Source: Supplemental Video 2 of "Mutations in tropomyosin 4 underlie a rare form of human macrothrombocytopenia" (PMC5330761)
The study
The authors ask what TPM4, a protein that forms copolymers with actin, does in megakaryocytes, the large polyploid cells that make platelets. They use human samples and mice, including a mouse line called Plt53 with a splice-site mutation in Tpm4 that removes functional TPM4 protein.

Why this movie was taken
It is one of two time-lapse movies of megakaryocytes, which the paper grows from mouse fetal liver cells, filmed around the time they may form proplatelets (filamentous protrusions from which platelets arise). The text cites both videos together. This one is probably the homozygous mutant (Tpm4 Plt53/Plt53) and Video 1 probably the wild type, but no label or caption confirms this. Single panel, greyscale transmitted-light image, with no fluorescent marker visible. 70 frames; frame interval, total duration and scale are not given.

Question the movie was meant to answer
How does the shape of these megakaryocytes change over time, and do they form proplatelets, and of what form?

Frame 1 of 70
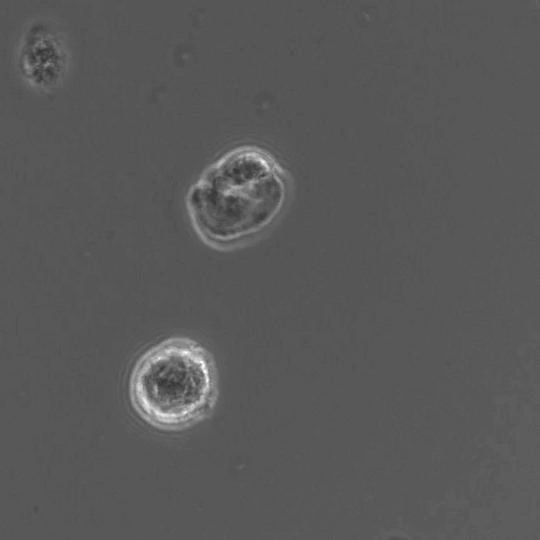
Megakaryocytes are giant polyploid cells that replicate their DNA without dividing and stock their cytoplasm with granules and an internal membrane reserve, the demarcation membrane system. From other work, a mature cell spends this reserve on proplatelets: microtubules bundle and slide to lengthen the shafts (PMC6194603), while cortical actin and myosin II set the tension that resists or shapes these protrusions (PMC6406210), and actin supports their bending and branching. Tropomyosin 4 runs along actin filaments; its short isoform favours recruitment of myosin IIA and slows its release under load (PMC4742800), so its loss could alter how the cortex holds tension and gives way. The movie tests that through cell shape; the genotype of these cells is probably mutant, but unconfirmed.

At the start, neither large cell has a proplatelet. The lower megakaryocyte is nearly spherical, with a dense granular centre inside a paler peripheral zone, which fits a cortex under even tension; its margin is slightly roughened on one side. The upper cell is less regular: clefts separate a compact dark lobe from a broader body, and a smooth, thin rim surrounds them. It may be one cell beginning to reorganise, or a smaller cell pressed against a larger one. The small, ragged granular body far from both is probably a dying cell or remnant.

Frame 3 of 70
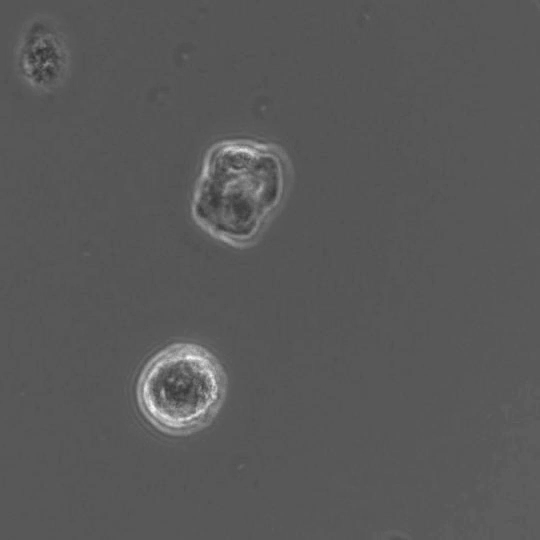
The upper megakaryocyte is remodelling its whole body rather than extending anything. Its rounded outline becomes boxy, then waisted, with shallow indentations that form on both flanks and shift between frames while overall size stays similar. Actomyosin contraction that is uneven around the cortex would do this, pulling some stretches in while cytoplasm bulges between them; cell rotation could contribute to the apparent change. The deep clefts fade, and the compact lobe becomes a less distinct granular patch inside a shared rim. That favours one lobed cell over two pressed together, without excluding the latter. No tapered shaft appears, so this is not yet proplatelet formation.

The lower megakaryocyte stays round, its granular core still centred, and its roughened margin becomes smoother, so that was probably transient ruffling or small blebs. It shifts slightly while the ragged remnant stays put, so the cell itself moved, by weak adhesion and drift or by its own activity. The remnant's lack of change fits a dead cell.

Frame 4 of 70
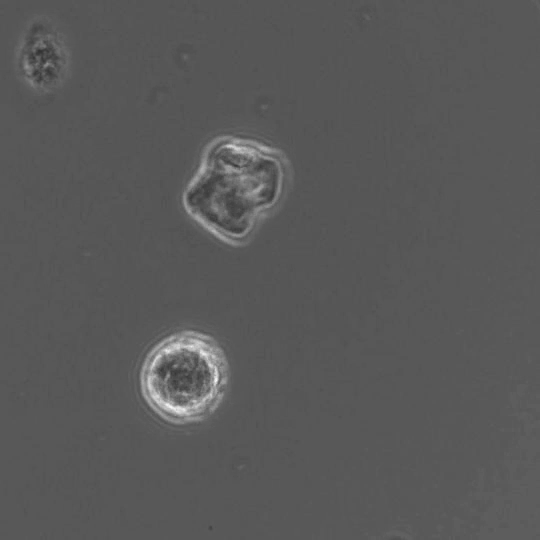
The upper megakaryocyte carries its remodelling further. The indentations on its two flanks now persist and deepen, while the corner below one of them pushes outward into a blunt lobe. Stretches of cortex are probably contracting and displacing cytoplasm into weaker neighbouring stretches. Local actin-driven protrusion or partial rotation could also contribute. Dark granular cytoplasm fills the new lobe almost to its rim, so this is bulk deformation of the cell body. A proplatelet would instead start as a narrowing shaft, and none is present.

The lower megakaryocyte stays spherical but moves about a seventh of its diameter toward its neighbour, while the remnant does not move. A curved streak in its granular core keeps roughly the same place within the cell, which suggests sliding or drifting more than rolling. It shows no leading edge, so passive drift of a weakly attached cell is likely. Its peripheral zone is again uneven on one side, so the smoothing noted earlier was not lasting.

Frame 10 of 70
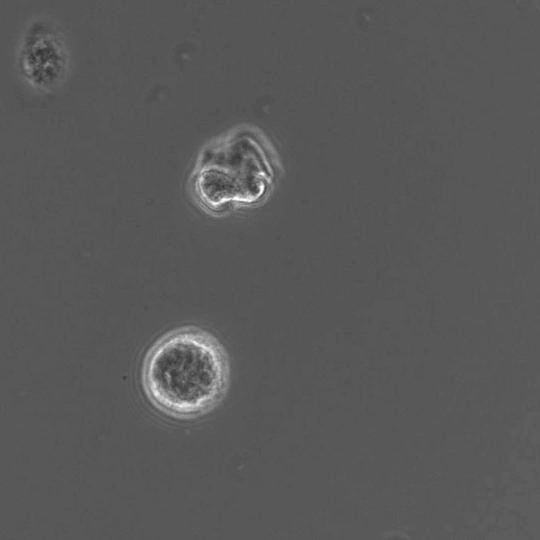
The upper megakaryocyte pulls in the blunt lobe it had pushed out and folds into a more compact body. The retraction is abrupt, between frames 5 and 6, after which the flank indentation narrows into a sharp cleft and creases cross the cell. By frame 9 the creases have given way to a two-lobed, bright-edged mass along the side facing its neighbour, with flatter, dark-mottled cytoplasm behind it; this form holds into frame 10. A brighter phase halo suggests that side has become thicker, so the smaller footprint need not mean lost volume. Actomyosin contraction probably drives the infolding, though detachment and tumbling of a lobed cell could expose new faces. The clefts' return shows that their earlier fading was temporary. No shaft has formed; the cell is still cycling through shapes.

The lower megakaryocyte stays round with little net movement, so its earlier drift has largely stopped. Its margin turns slightly angular, then smooth, suggesting only minor, reversible cortical activity.

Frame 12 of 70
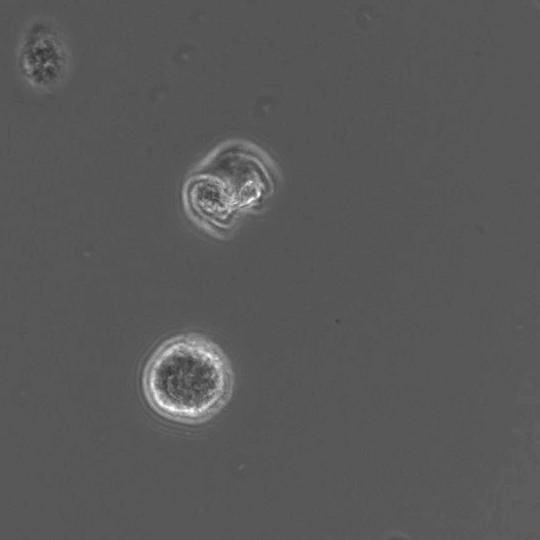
The upper megakaryocyte is drawing in the cortex between its two lobes, so the shallow dip facing its neighbour deepens over successive frames into a sharp notch. By frame 12, bright creases converge at its apex. One lobe meanwhile bulges toward the lower cell as a broad, blunt lip, while the other becomes a smaller, bright-edged knob and the cytoplasm behind them rounds up. Localised actomyosin contraction at the notch, pushing cytoplasm into the adjoining lobe, would explain these linked changes. Rolling of a folded cell remains possible, because the bright halo along the lobes weakens and several concentric fringes appear, suggesting that their height or focus has changed. The lip is wide and shows no narrow shaft, so it is not yet a proplatelet.

The lower megakaryocyte keeps its round body and central granular core. A small lateral bulge in frame 11 largely subsides by frame 12, suggesting that its cortex still yields only locally and briefly.

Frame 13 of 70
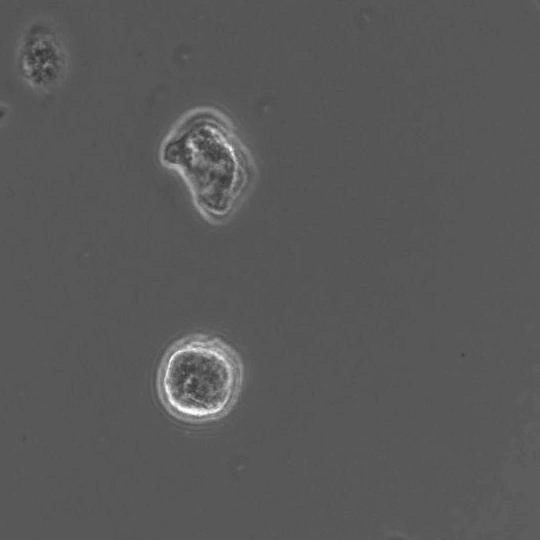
The upper megakaryocyte unfolds within one frame interval, so the notch drawn in over the preceding frames was reversible, not a step toward dividing the cell into lobes. Its cytoplasm now forms one elongated, bean-shaped body, with dark granules spread along most of its length. One flank is concave, and a short, dark knob projects at the end farther from its neighbour. Release of contraction at the notch, with new contraction along the concave flank, could redistribute cytoplasm this way. The body also shifts away from the lower cell while the remnant stays put, so tumbling or partial detachment may have exposed another face; the knob therefore cannot be matched securely to an earlier lobe. It is blunt and broad-based, so still no proplatelet shaft.

The lower megakaryocyte slides sideways by roughly a seventh of its diameter, resuming its drift. Its granular core becomes squarer and more sharply bounded, with a new pattern of streaks, which fits some rotation or mild internal rearrangement, while its outer margin stays nearly round.

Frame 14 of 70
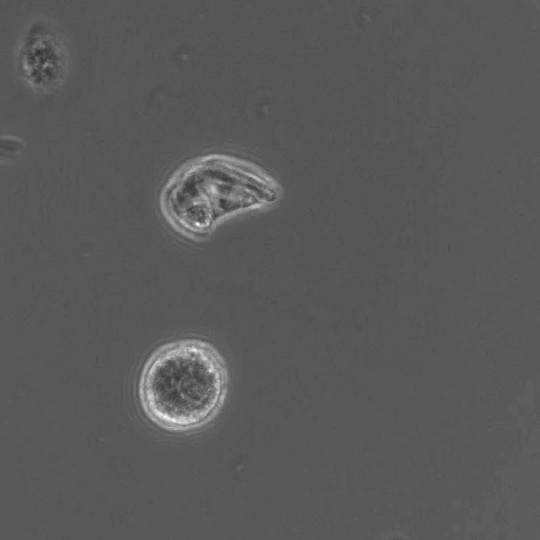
The upper megakaryocyte turns and draws out one end into a taper, giving a comma-shaped body. Its concave flank swings to face more toward the lower cell, and the rounded, bright-edged lobe at the blunt end fits the earlier knob carried round by whole-cell rotation. The opposite end narrows more than in frame 13, so the cell probably also deforms, with cortical contraction displacing cytoplasm. A dark band follows the convex flank into the tip; it could be a fold or aligned cytoplasm, and microtubule bundling cannot be judged here. The taper remains continuous with a broad body, so it is at most a possible start of extension, not a proplatelet. The whole cell also moves back toward its neighbour by about a third of the lower cell's diameter.

The lower megakaryocyte slides back by about a fifth of its diameter, undoing the drift of the previous interval. Both cells again move far in the same interval, in different directions, while the remnant stays put; a shared disturbance of loosely attached cells is possible. The lower cell's granular core loses its square, sharp edge and grades into a granular periphery, suggesting rotation or mild internal redistribution, though focus may contribute. The squared core was therefore transient.

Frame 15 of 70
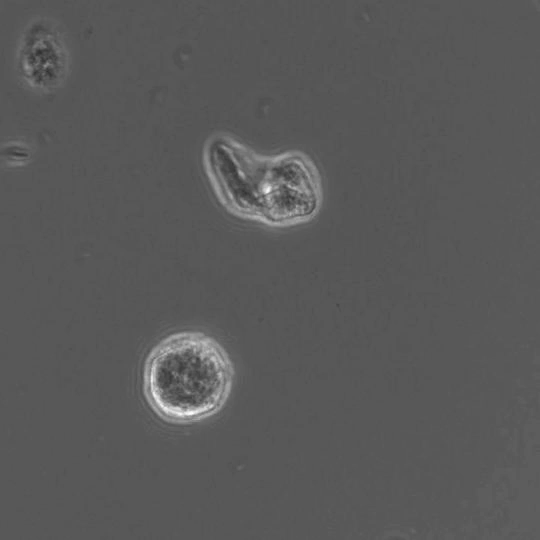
The upper megakaryocyte probably swings round by nearly half a turn and bends more sharply, so the taper from frame 14 does not lengthen into a shaft. Its concavity now faces away from the lower cell, and the dark band again follows the convex flank into one end, as expected if the comma-shaped body was carried round. That end is now a thick, blunt arm joined to a bulky granular lobe. A crease and a bright spot mark the bend, where cortical contraction may be folding the cell. Alternatively, the taper was withdrawn and a new arm pushed out on the opposite side; one interval cannot settle this. The whole body also shifts by about half the lower cell's diameter, while the remnant stays put, pointing to weak adhesion. Neither process has yet produced a proplatelet.

A separate blunt process with a slender dark core reaches further in from beyond the field's edge, by about a third of the lower cell's diameter. It is probably part of an unseen cell; with its base hidden, whether it is a proplatelet cannot be judged.

The lower megakaryocyte drifts slightly toward its neighbour. One flank flattens mildly while its granular core persists, consistent with the small cortical changes seen before.

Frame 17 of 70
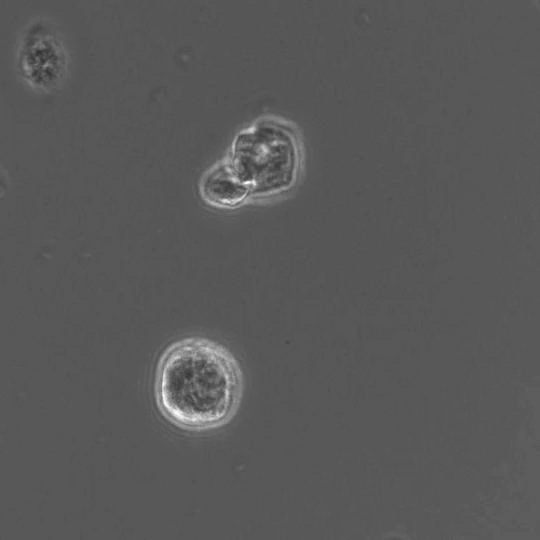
The upper megakaryocyte gives up its bent-arm form and gathers into a bulky lobe joined to a much smaller one. The arm persists into frame 16 as the fold at the bend sharpens; the change then comes within one interval. By frame 17 a pinched junction with bright creases separates the lobes. A tightening actomyosin band at the fold could pinch off the small lobe while the arm is pulled in, but tumbling may instead show a folded cell from another side, so neither lobe can be matched securely to the arm. Each lobe has its own distinct edge, which keeps alive the possibility of two attached cells. The small lobe is rounded and granular with no shaft, so it is not a recognisable proplatelet.

The lower megakaryocyte drifts about a seventh of its diameter, slightly away from its neighbour. Its core is round in frame 16 but squarer and streaked in frame 17, so the squaring seen in frame 13 recurs, probably through rotation or mild rearrangement.

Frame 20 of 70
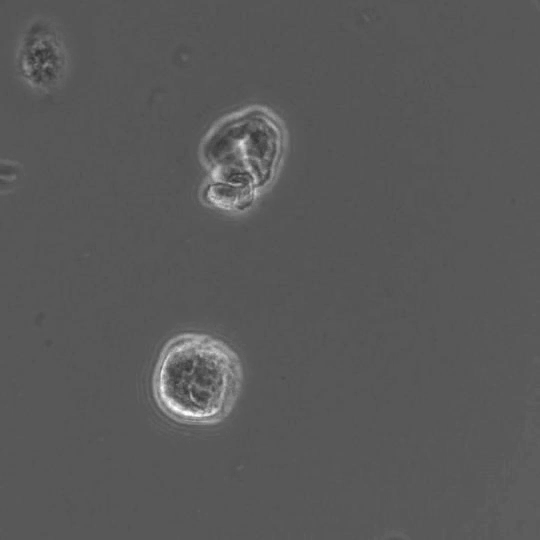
The upper megakaryocyte keeps its small companion lobe, but the two now overlap. Over frames 18 and 19 the small lobe's rounded outline runs on across the larger body, and a bright crease cuts across it where the two edges cross. By frame 20 the lobe has swung to the end nearer the lower cell, beside stacked folds. A complete contour through the overlap makes a separate small cell stuck to the megakaryocyte more plausible, so my early preference for one lobed cell was too strong; a lobe folded over its own body still fits. Either way, the pinch of frame 17 is not severing the lobe.

The larger body goes from boxy to rounded, then narrows toward the lobe while its central bright spot becomes a branched crease, probably cortical folding or partial rotation. No shaft emerges.

The lower megakaryocyte stays almost in place. Its core streaks rearrange and its peripheral zone widens slightly on one side, suggesting slight rotation or cortical movement.

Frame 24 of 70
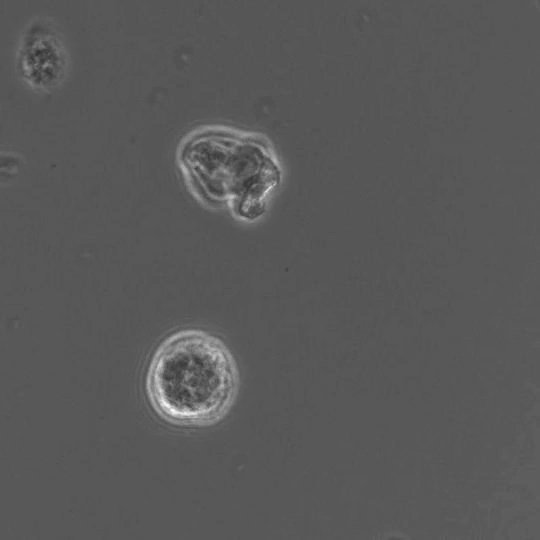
The upper megakaryocyte changes in two abrupt steps: its small companion lobe is first recast, then the whole assembly turns. Between frames 21 and 22 the lobe loses its rounded outline and becomes a granular foot with a straight, bright outer edge, broadly continuous with the larger body. Local cortical contraction could flatten it, or the lobe could have tipped to show its side. Loss of the complete contour weakens the case for a separate attached cell, though a small cell seen edge-on is not excluded. The form holds through frame 23; then foot, bright edge and adjoining notch swing together by frame 24, so this step is mostly whole-cell rotation, with slight bending of the foot. That shows how readily this weakly attached cell turns. The foot remains short and broad, not a proplatelet shaft.

The lower megakaryocyte loses its squared core and streaks as its peripheral zone evens out, another reversal of that state. A small dent in its margin at frame 23 is gone by frame 24, so its cortex recovers quickly.

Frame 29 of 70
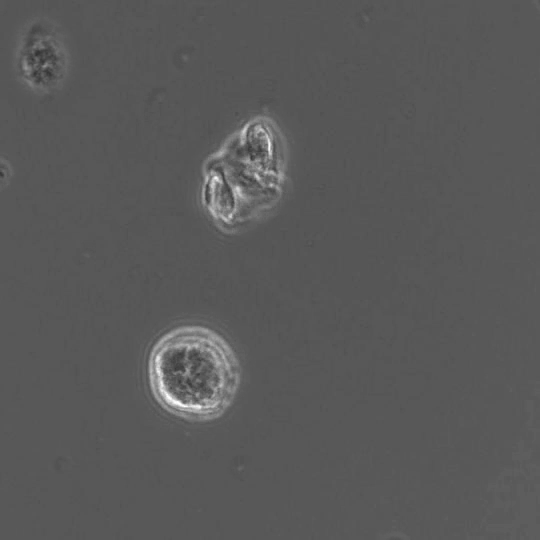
The upper megakaryocyte turns back the opposite way as one unit, and its granular cytoplasm becomes more sharply divided between two ends. Foot and opposite granular end swing together, first undoing the turn into frame 24 by about frame 27 and then going past it, for roughly 100 degrees in all; the swing is gradual until an abrupt last step into frame 29. A cell that rocks back and forth fits loose attachment better than steady rolling. The foot also changes: its pointed corner at frames 25 and 26 rounds off by frame 27 into a dark-edged oval, while paler cytoplasm bulges beside it. By frame 29 two compact ovals sit at opposite ends of a pale, angular, creased body. Cortical contraction may be squeezing granule-rich cytoplasm apart, leaving a thinner middle, though tilting could expose this arrangement. The foot's returning contour revives the attached-cell possibility I had weakened, but the second oval also fits folding of one cell. Both ovals are broad, with no shaft between them, so this is not a proplatelet.

The lower megakaryocyte barely moves; its core becomes squarer again and its peripheral zone uneven, without lasting change in outline.

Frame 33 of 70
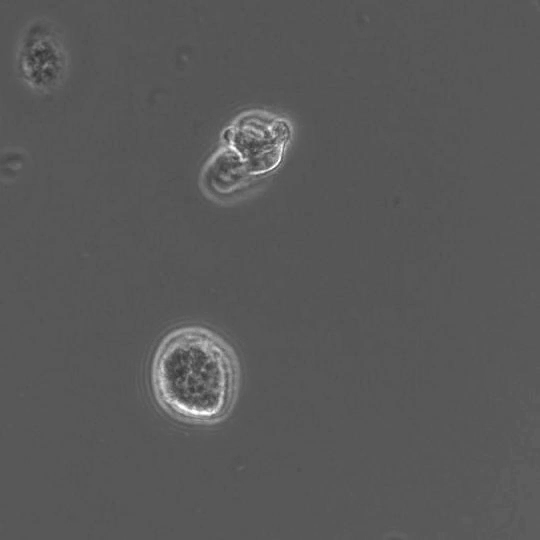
The upper megakaryocyte folds its pale middle into the stack, so the division of granules between two ends in frame 29 was only temporary. From frame 30 to 32 a third granular lobe takes shape between the two ovals, bright creases tighten between the lobes, and the outline shortens. Cortical contraction probably pleats one flexible cell here. Three lobes are harder to explain by a single attached neighbour, though that is not excluded.

The change into frame 33 is abrupt: the stack becomes a compact, creased granular mass joined at a notch to a smoother, rounded lobe facing the lower cell. Whole-cell tumbling, contraction or both could do this, and the lobes cannot be matched across the step. Two small knobs on the mass may be blebs or fold ends; neither has a shaft, so there is still no proplatelet.

The lower megakaryocyte stays in place. By frame 33 its core loses its central streak and it becomes slightly oval, again suggesting mild cortical change or rotation.

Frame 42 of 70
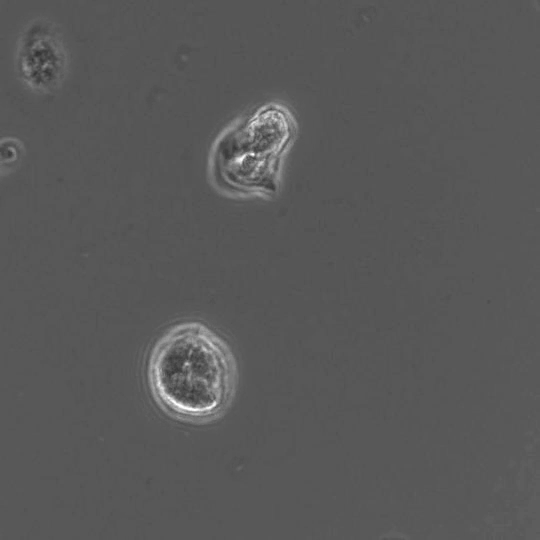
The upper megakaryocyte first draws its smooth lobe into a thick arm, then takes it back into the body. Through frame 37 the lobe narrows and bends at its notch, with granular cytoplasm filling it to a blunt tip. By frame 39 it curls against the granular mass, and by frame 41 it has merged into a broad flap along that flank, ending in a pointed corner. Contraction around the arm's base, followed by release, could drive this cycle, though the curling may be partly whole-cell rotation. The arm is the most shaft-like form since the bent arm of frames 15 and 16, but it is wide and short-lived, so it is at most an abortive extension. The two knobs are lost by frame 39, which fits transient blebs or folds. Shape then holds into frame 42, with a bright crease around a small rounded pocket inside.

The lower megakaryocyte raises a slight, blunt peak on the side facing its neighbour and regains core streaks, a small cortical change without protrusion.

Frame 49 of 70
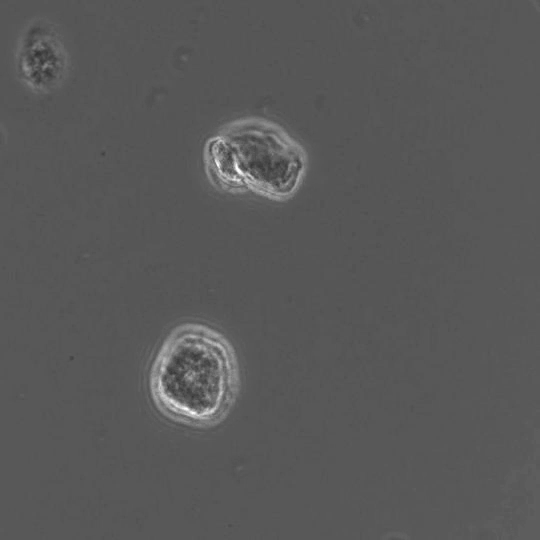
The upper megakaryocyte gathers most of its granular cytoplasm into one broad lobe, undoing the flap that had looked stable. Its pointed corner first fills with dark granules and becomes a blunt knob by frame 43, while a small bleb-like bump appears on the opposite flank. Between frames 44 and 45 the change is abrupt: a large oval body now joins a small, hooked granular lobe at a pinched, bright crease. Cortical contraction at the crease probably drives this, though tumbling could expose it. The two parts then turn together by about 60 degrees through frame 49, mostly as whole-cell rotation, with some refolding of the small lobe. This return to a large-and-small form like that of frame 17 suggests shape cycling, but also keeps an attached cell possible. The hook is short and thick, so still no proplatelet.

The process at the field's edge shows a blunt granular end at frame 44 and is out of view by frame 49, so it too moves in and out; it probably belongs to another unseen megakaryocyte.

The lower megakaryocyte loses its blunt peak by frame 44, then its core squares again and its outline becomes slightly angular, without protruding.

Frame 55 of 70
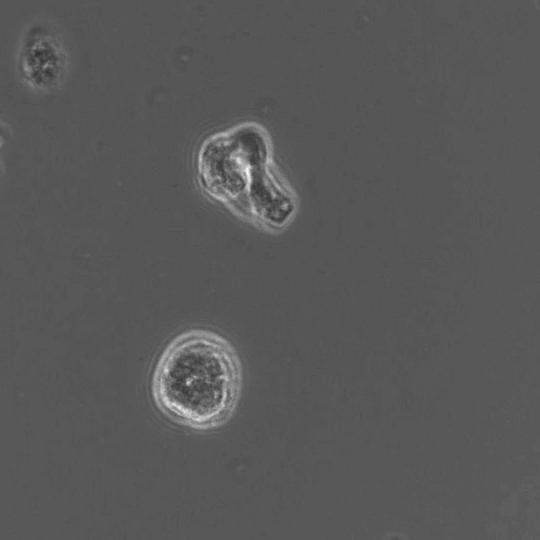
The upper megakaryocyte redistributes its granular cytoplasm again, turning the broad lobe into a thick arm. Through frame 52 the lobe lengthens away from the small hooked lobe and its middle pales, while the pinched crease softens. The change into frame 53 is abrupt: a clear centre opens, granules are left around it, the small lobe enlarges, and a dark band runs along the far flank into a narrowed end. By frame 55 that band has thickened into a granule-filled arm, the flank above it is indented, and a bright crease divides arm from rounded lobe. Cortical contraction probably squeezes cytoplasm out of the middle and into both parts, though a cell folding or tilting onto its edge could look similar. A pale sheet still bridges the two parts, which favours one continuous folded cell over an attached neighbour. The arm is blunt and wide like earlier transient ones, so it is not yet a proplatelet.

The lower megakaryocyte loses its angular outline and squared core, rounding up again with little drift.

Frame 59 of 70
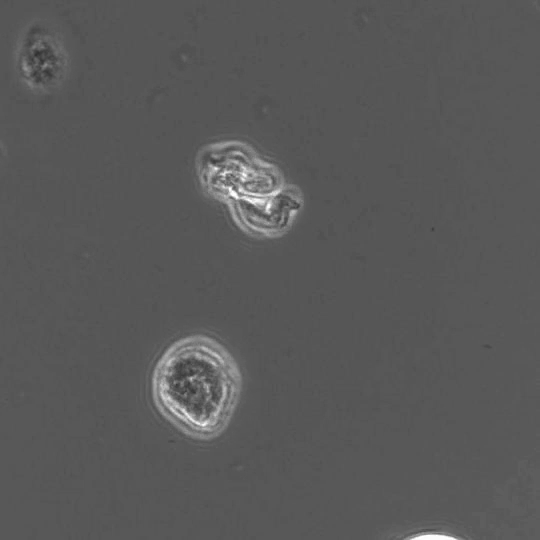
The upper megakaryocyte holds its thick arm for several frames, then loses it in one step, so this extension too is abortive. Through frame 58 the flank pinches in at mid-arm, separating a smooth, dark, granule-poor knob from a granular end that broadens and comes to a point. Local cortical contraction at this waist probably squeezes cytoplasm to either side, but the arm does not lengthen or thin into a shaft. By frame 59 the cell is a shorter, heavily folded stack: a creased granular lobe overlies a smaller one containing a hooked dark band, with a bright cleft between them. Contraction could fold the arm in this way, but tumbling is equally plausible. A very bright curved rim, probably of a rounded cell, appears at the field's edge in the same frame, and the process at the other edge leaves view. The lower cell moves only about 2% of its diameter, so a strong general flow is unlikely to have turned the upper cell. The separate lobe contours revive the attached-cell possibility.

The lower megakaryocyte's core narrows into a teardrop by frame 59 and its outline becomes slightly angular on the side away from its neighbour, probably another mild cortical change or rotation.

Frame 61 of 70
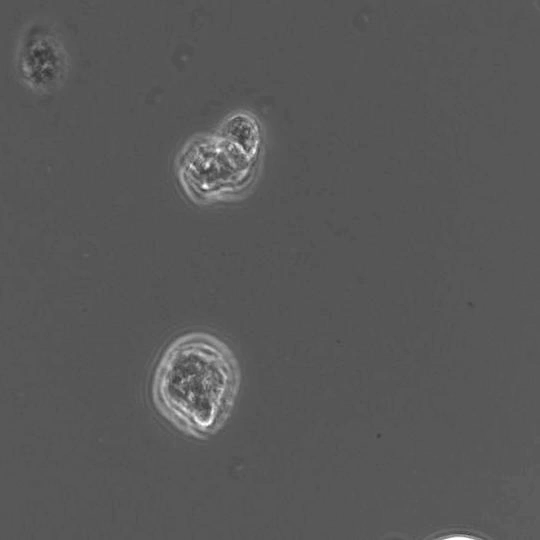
The upper megakaryocyte folds further, then collects into a compact granular body with one small oval lobe, again without making a shaft. In frame 60 its contours multiply: a small dark-edged bulge appears on the flank opposite the hooked lobe, and bright creases converge between at least four parts. By frame 61 the hooked band and extra bulge are gone, and the oval lobe sits on the side away from the lower cell. Cortical contraction may have gathered the folds together, but the whole cell also moves by roughly a third of the lower cell's diameter, so tumbling probably contributes and the lobes cannot be matched. The oval's sharp contour renews the resemblance to frame 17 and leaves an attached cell possible.

The lower megakaryocyte's core is fuller in frame 60, then tapers again to a bright-edged point by frame 61, almost reaching the margin. The whole outline becomes mildly egg-shaped toward that point, with its long axis now about 1.15 times its short one. This could be uneven cortical squeezing or rotation of an asymmetric cell; no process extends from the margin.

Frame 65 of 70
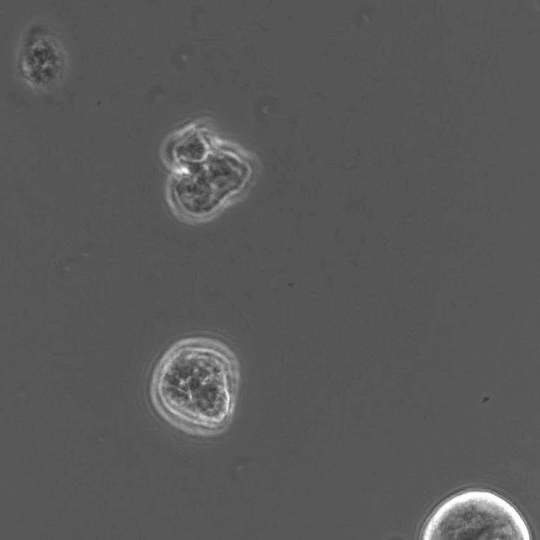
The upper megakaryocyte keeps its small lobe but smooths out the folded body beneath it. The lobe stays oval through frame 62, then becomes smaller and more angular by frame 63 as it shifts around the body by nearly a quarter turn in all. Into frame 64 most of the body's creases disappear, leaving two broad granular bulges, one with a blunt corner. Relaxing cortical folds could release cytoplasm into these bulges while contraction persists at the bright notch beside the lobe, though tumbling probably contributes. The form holds into frame 65. The lobe's distinct edge still permits an attached cell, and nothing has narrowed into a proplatelet shaft.

The lower megakaryocyte is most egg-shaped at frames 62 and 63, then its core loses the teardrop point and broadens toward one flank, and the outline is rounder again by frame 65. That taper was temporary and led to no process.

The bright-rimmed object entering the field has a granular interior and is as large as a megakaryocyte, so it is probably a rounded, highly refractile cell. Its back-and-forth movement suggests weak attachment.

